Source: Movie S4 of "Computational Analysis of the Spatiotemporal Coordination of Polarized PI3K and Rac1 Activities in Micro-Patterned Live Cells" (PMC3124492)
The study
The authors confine mouse embryonic fibroblasts to fibronectin-coated strips, so that a cell has one end joined to a neighbouring cell (junction end) and one end without cell contact (free end). They add the growth factor PDGF and follow fluorescent probes for PI3K or Rac1 activity together with movement of the cell edge.

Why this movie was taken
It is the representative cell for the Rac1 probe. The serum-starved cell expresses PAK-PBD-YFP, which binds active Rac1; its fluorescence is shown in pseudocolour (cold colours low, hot colours high) over the grey DIC image. Other cells, without probe fluorescence, appear only in DIC. PDGF (50 ng/ml) is mixed evenly into the medium at 0 min. The intensity is not a ratio, so cell thickness can also affect it. 40x objective; 30 frames, printed clock from -6.0 to 37.7 min, on average about 1.5 min apart. No scale bar.

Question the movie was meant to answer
How is the Rac1 probe distributed along the cell, and how does the free end behave, before and after PDGF?

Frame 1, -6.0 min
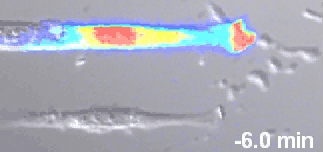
This fibroblast lies stretched along a fibronectin strip, which leaves it little choice but to extend or retract lengthwise. One end abuts an unlabelled neighbour, and the other is free. PDGF normally activates its receptor tyrosine kinases, which recruit PI3K. PI3K products and other signals then act on exchange factors that load Rac1 with GTP. Active Rac1 binds effectors such as PAK and, through WAVE and Arp2/3, drives the branched actin that pushes lamellipodia forward. PAK-PBD-YFP borrows PAK's Rac-binding domain, so it should gather where active Rac1 is plentiful. Because PDGF will arrive evenly, any bias toward one end must come from the cell's own polarity, including its contact with the neighbour.

Six minutes before stimulation, the starved cell is already polarized. Its free end spreads into a small, angular fan where the probe is strong, separated by a low-signal neck from a second maximum in the cell body, while signal falls off toward the neighbour. The fan is probably thin, so thickness alone explains its signal poorly, and basal Rac1 activity there is likely. The body maximum is ambiguous: thick cytoplasm or probe held in the nucleus could produce it. A single frame cannot show whether the fan is protruding, and PDGF cannot have caused this asymmetry.

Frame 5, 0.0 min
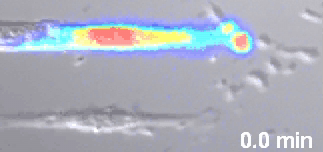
The starved cell remodels its free end without lasting advance, so this is the restless baseline that PDGF will act on. Over six minutes the angular fan draws in its corners and becomes a rounded knob, while its strong-probe zone shrinks. The tip slips back slightly by -4.5 min, pushes out again by -1.5 min and ends where it began on the strip. From about -3 min, a second, smaller focus grows on the flank just behind it. Any Rac1-driven actin assembly here is therefore being cancelled, perhaps by retraction and weak adhesion.

Rounded lobes could be ruffles folding up, or blebs pushed out by myosin-driven pressure. Both would be thicker than a flat lamella, so my earlier argument that thinness favours real Rac1 activity at the tip is now weaker. Focus is soft and worsens toward 0 min, so part of the rounding and of the signal loss in the knob may be blur rather than lower Rac1 activity. The body maximum barely changes, as expected of a pool set by thickness or nuclear probe. PDGF is only now being added, so none of this reshaping can be a response to it.

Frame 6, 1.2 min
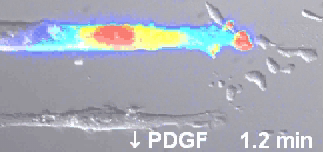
Just over a minute after PDGF was added, the fibroblast has not yet advanced: the free-end knob still holds strong probe signal at the same place on the strip. PDGF receptors can be phosphorylated within a minute, but building a lamellipodium usually takes longer, so signalling may already be running ahead of visible movement.

The most suggestive change is just behind the knob, where the cell shows a small pointed projection with raised probe on the flank opposite the earlier focus. This could be new Rac1-driven actin assembly, or more of the baseline restlessness. Sharper focus in this frame, seen in the unlabelled cell too, could also have revealed it, so I would not yet call it a PDGF response.

The body maximum now has a clean oval outline, which favours probe in or over the nucleus rather than a local Rac1 hotspot. The knob looks more irregular, so blur probably exaggerated its rounding at 0 min, weakening my bleb suggestion.

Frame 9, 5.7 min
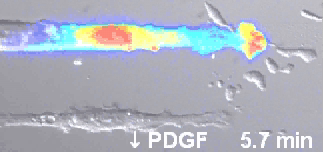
The fibroblast now turns PDGF signalling into directed protrusion at its free end, while the junction end shows no comparable outgrowth. The response comes in steps. By 2.7 min the flank foci behind the knob have gone and the neck has filled in, with a low-probe point briefly touching the particle beside it, yet the tip has not moved. By 4.2 min the tip is advancing, and by 5.7 min it has spread into a lobed fan wider than the neck, about two-fifths of the body maximum's length ahead of its resting place. This delay fits the time needed for Rac1 to engage WAVE and Arp2/3 and for new adhesions to hold the edge.

Strong probe rides with the advancing front, but its peak is patchier than in the compact knob. Thinning of the spreading fan could explain that without Rac1 activity falling. The body maximum and the cytoplasm ahead of it dim slightly, perhaps through probe recruitment or bleaching.

The flanks respond weakly too: a small probe-rich nub sits beside the body from 2.7 to 5.7 min, and a raised patch nearer the junction appears only at 4.2 min. The pointed flank projection at 1.2 min was transient, so it probably was not the start of this advance.

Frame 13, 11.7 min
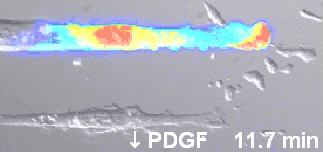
The fibroblast keeps rebuilding its free end but gains little ground, so the early PDGF surge gives way to unstable, competing protrusions. By 7.2 min the fan has broken up into a probe-rich band running along one flank and a small tip. By 8.7 min the flank patch lies farther back and the tip is a knob reaching slightly ahead. At 10.2 min that patch is gone and a lobe swells on the opposite flank, and by 11.7 min a strong crescent lines the front.

The rearward shift suggests a ruffle losing its hold and being swept back by actin flow, though one patch fading while another forms would look similar. Folded ruffles are thick, so thickness may contribute to the bands, and thinning of the fan now looks a less secure explanation for its earlier patchiness.

Behind the front, the neck has become a broad, low-probe lamella. This fits Rac1 activity confined to the edge. The body maximum and low junction end barely change.

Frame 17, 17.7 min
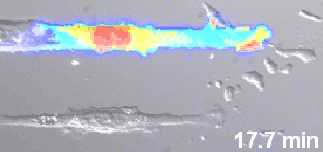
The fibroblast keeps spending its Rac1 activity on short-lived ruffles, so its free end is remodelled with almost no net advance. At 13.2 min strong probe fills a broad, blunt front that edges slightly ahead. By 14.7 min the tip has slipped back and the signal forms an oblique band trailing down one flank. At 16.2 min the strongest patch lies inside the lamella, behind a notched, weaker front, and by 17.7 min it is back along the flank. This favours ruffles folding back over the cell, though separate patches forming and fading remain possible. In other PDGF-treated fibroblasts, a retracting edge loses its Rac1 activity while a second zone appears farther back (PMC4766498), which would also fit. Either way, it corrects my view that high probe is confined to the edge; fold thickness may add to the inner patch.

On the opposite flank, a side projection again reaches the attached particle at 16.2 min, with a strong focus by 17.7 min. The particle probably offers a foothold off the strip, so local adhesion may be promoting Rac1 there. A small nub also grows from the flank beside the body by 17.7 min. The body maximum keeps its place with a ragged outline, while the junction end stays low.

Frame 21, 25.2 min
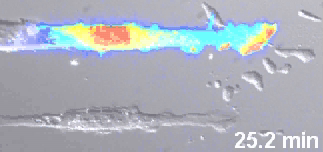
The fibroblast now sustains its PDGF response with repeated rounds of protrusion at the free end, and keeps a small gain. At 19.2 min raised probe fills a flared front, strongest at one corner. By 20.7 min a rounded lobe reaches farthest ahead, yet it carries almost only intermediate probe. At 22.2 min the tip has slipped back slightly and strong signal returns as two foci across a notch. By 25.2 min an oblique probe-rich band spans the front, still a little ahead of its 17.7 min position. Such cycling suggests actin assembly competing with retraction and incomplete adhesion. The lobe shows that farthest reach and strongest probe need not coincide: it may be thin, or pushed out by pressure before Rac1 builds up there.

The side projection stays on the particle, but its focus fades by 20.7 min, so contact there does not by itself sustain Rac1, contrary to my suggestion. The nub beside the body sharpens into a probe-rich point by 20.7 min and is largely withdrawn by 22.2 min. Small flank patches appear behind the front by 25.2 min, perhaps local ruffles.

The body maximum keeps its place and the junction end stays low. The unlabelled fibroblast on the other strip also spreads its free end forward, so this advance is not unique to the probe-expressing cell.

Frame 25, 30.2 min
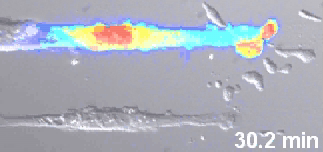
The fibroblast keeps its Rac1-rich front cycling half an hour after PDGF, but redirects protrusion from flank to flank and gains little or no ground. By 26.7 min the oblique band has collapsed to a lobe on one corner of the front, while a weaker probe-rich strip lines the opposite flank. Patches there lie farther back than at 25.2 min and fade by 28.2 min, as expected if ruffles are swept rearward, though I cannot be sure they are the same patches.

Strong probe then fills a blunt front and extends back along that flank by 29.3 min. Within the next minute a smooth, rounded lobe bulges sideways, cleft from the tip, carrying mostly intermediate probe with a strong streak. It probably overhangs the non-adhesive border, so it may be an unanchored ruffle or a pressure-driven bleb; thickness could raise its signal.

A narrow spike rises beside the body at 28.2 min, shortens to a probe-rich stub by 29.3 min and leaves only a low nub at 30.2 min, so flank outgrowth is possible but does not extend far. The junction end stays low.

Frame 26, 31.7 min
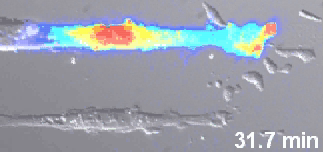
The fibroblast converts the sideways lobe into part of a broader, flatter free end, still without moving forward. Instead of pinching off or shrinking back, the lobe keeps its sideways reach and takes on an angular corner, while the lamella widens behind it and joins the neck along a concave edge. Such inward curves typically form where contractile tension pulls on membrane held at a few points, so the corner has probably found some anchorage. This weakens my bleb suggestion and favours a ruffle settling down.

The strong streak through the lobe shrinks to a focus near the corner, joined by a raised band to the persistent tip maximum, while part of the lobe drops to low probe. Local Rac1 activity may be falling, but flattening alone could lower the signal.

Beside the body, a small probe-rich bump rises where the 28.2 min spike had shrunk, so this flank site is being reused rather than abandoned. The unlabelled fibroblast also reshapes its free end and puts out a small flank projection, so ruffling away from the tip is not peculiar to the probe-expressing cell. The junction end stays low.

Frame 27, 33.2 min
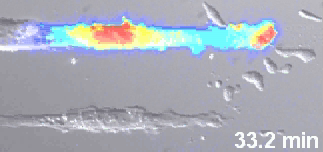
The fibroblast withdraws its sideways lobe within 1.5 minutes and gathers strong probe back at the tip, so protrusion turns lengthwise again without clear advance. The angular corner has gone and that flank again runs nearly straight, while the corner focus and tip maximum give way to one oblique band across the front. Such fast loss means any anchorage there was too weak to resist contraction, so I was wrong to see the ruffle settling down. The band may be renewed Rac1 activity, or the lobe's membrane and probe folding into a thicker front.

Behind it, a blunt, low-probe projection appears on the same flank; it is probably separate local outgrowth. On the opposite flank, a spot just ahead of the particle that was faintly raised at 29.3 and 31.7 min grows into a small patch. The bump beside the body has persisted and sharpened, so this site stays active. The junction end stays low.

The unlabelled fibroblast also narrows and slightly retracts its free end.

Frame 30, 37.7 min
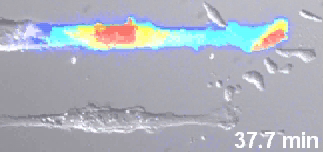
The fibroblast finally turns its ruffling into ground gained along the strip, throwing out one lobe in its largest single step and then rebuilding a broad front around it. By 34.7 min a smooth, rounded lobe reaches ahead and toward one flank with almost only intermediate probe, while the strongest patch stays behind at the opposite corner. The tip jumps by about a third of the body maximum's length. The lobe then merges into a wide front, a strong focus appears at its leading edge by 36.2 min, and an oblique band spans it by 37.7 min. Pressure may have pushed the lobe out before Rac1-driven actin and adhesion consolidated it, though a ruffle unfolding is equally possible and thickness may sharpen the band. The similar weak-probe lobe at 20.7 min slipped back within 1.5 minutes; this gain lasts the remaining three.

Meanwhile, the low-probe flank projection shrinks away. The patch ahead of the particle fades by 36.2 min, when a weak one behind it appears and is gone by 37.7 min. The bump persists beside the body. The junction end stays low, so uniform PDGF has been followed by sustained protrusion mainly at the free end. The unlabelled fibroblast also re-extends and flares its free end.

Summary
The strip limits this fibroblast mainly to lengthwise movement, with a neighbour at one end. PDGF signalling, partly through PI3K, normally loads Rac1 with GTP, and active Rac1 drives branched actin assembly through WAVE and Arp2/3. PAK-PBD-YFP reports where active Rac1 may gather, though thickness also raises its signal.

From -6.0 to 0 min, the starved cell was already polarized: strong probe marked a free end that changed shape without lasting advance. Tip advance became visible at 4.2 min after PDGF, and a lobed fan had formed by 5.7 min. Until about 33 min, probe-rich bands and lobes formed, shifted and faded with small, partly reversed gains. This probably reflects actin assembly competing with contraction and incomplete adhesion. A sideways lobe broadened at 31.7 min and was gone by 33.2 min. From 34.7 to 37.7 min a new lobe became a broad front. Altogether the tip gained about the length of the body maximum, over two-fifths of it by 5.7 min and a third in the single step before 34.7 min. Small nubs came and went on the flanks beside the body. The body maximum persisted, probably from thickness or nuclear probe.

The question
The movie answers partly. Before PDGF (-6.0 to 0 min), the probe had maxima at the free end and body and was low toward the junction; the free end was restless without lasting advance. Afterwards the same pattern remained, but the free-end maximum kept changing shape and place (5.7, 17.7, 31.7, 37.7 min) while the tip advanced by steps. Thus PDGF was followed by protrusion at an end already rich in probe, with no comparable protrusion seen at the junction. The study's multi-cell average (Movie S5) likewise shows a dominant body maximum, low junction and modestly raised, scattered free end before and after PDGF. A low junction fits neural crest, where N-cadherin contact lowers Rac1 at the contact and raises it at the free edge (PMC2913244). The unlabelled fibroblast also ended farther along its strip. The intensity cannot establish that Rac1 activity rose, and one probe-expressing cell with a short, softly focused baseline and no mock addition cannot prove that PDGF caused the advance.

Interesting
First, the lobe at 34.7 min led with almost only intermediate probe, and a strong focus reached its edge by 36.2 min. A similar lobe at 20.7 min slipped back by 22.2 min although strong foci then appeared. Pressure may push membrane out before Rac1 builds up, with adhesion deciding whether the gain lasts, but thinness could hide early activity. My confidence is low. Faster imaging of a Rac1 FRET ratio with actin and membrane markers, with and without myosin inhibition, would test this.

Second, probe patches often appeared farther back along the flanks, notably from 7.2 to 8.7 and 25.2 to 26.7 min. Ruffles may be swept rearward, separate patches could fade and form, or retraction may switch on a second Rac1 zone behind the edge, as in other PDGF-treated fibroblasts (PMC4766498). I am moderately confident that patches turn over, less so that they travel. Actin speckle imaging with a Rac1 FRET ratio would separate these explanations.

Third, intermediate signal retreated from the junction side between 5.7 and about 25 min and stayed reduced, while higher signal beside the body spread toward the junction from about 12 to 25 min and the body maximum did not fade. Uniform bleaching therefore explains it poorly; probe redistribution, shape change or local Rac1 decline could. My confidence in a Rac1 change is low. Ratio imaging, untreated controls and cadherin-blocked junctions would help.

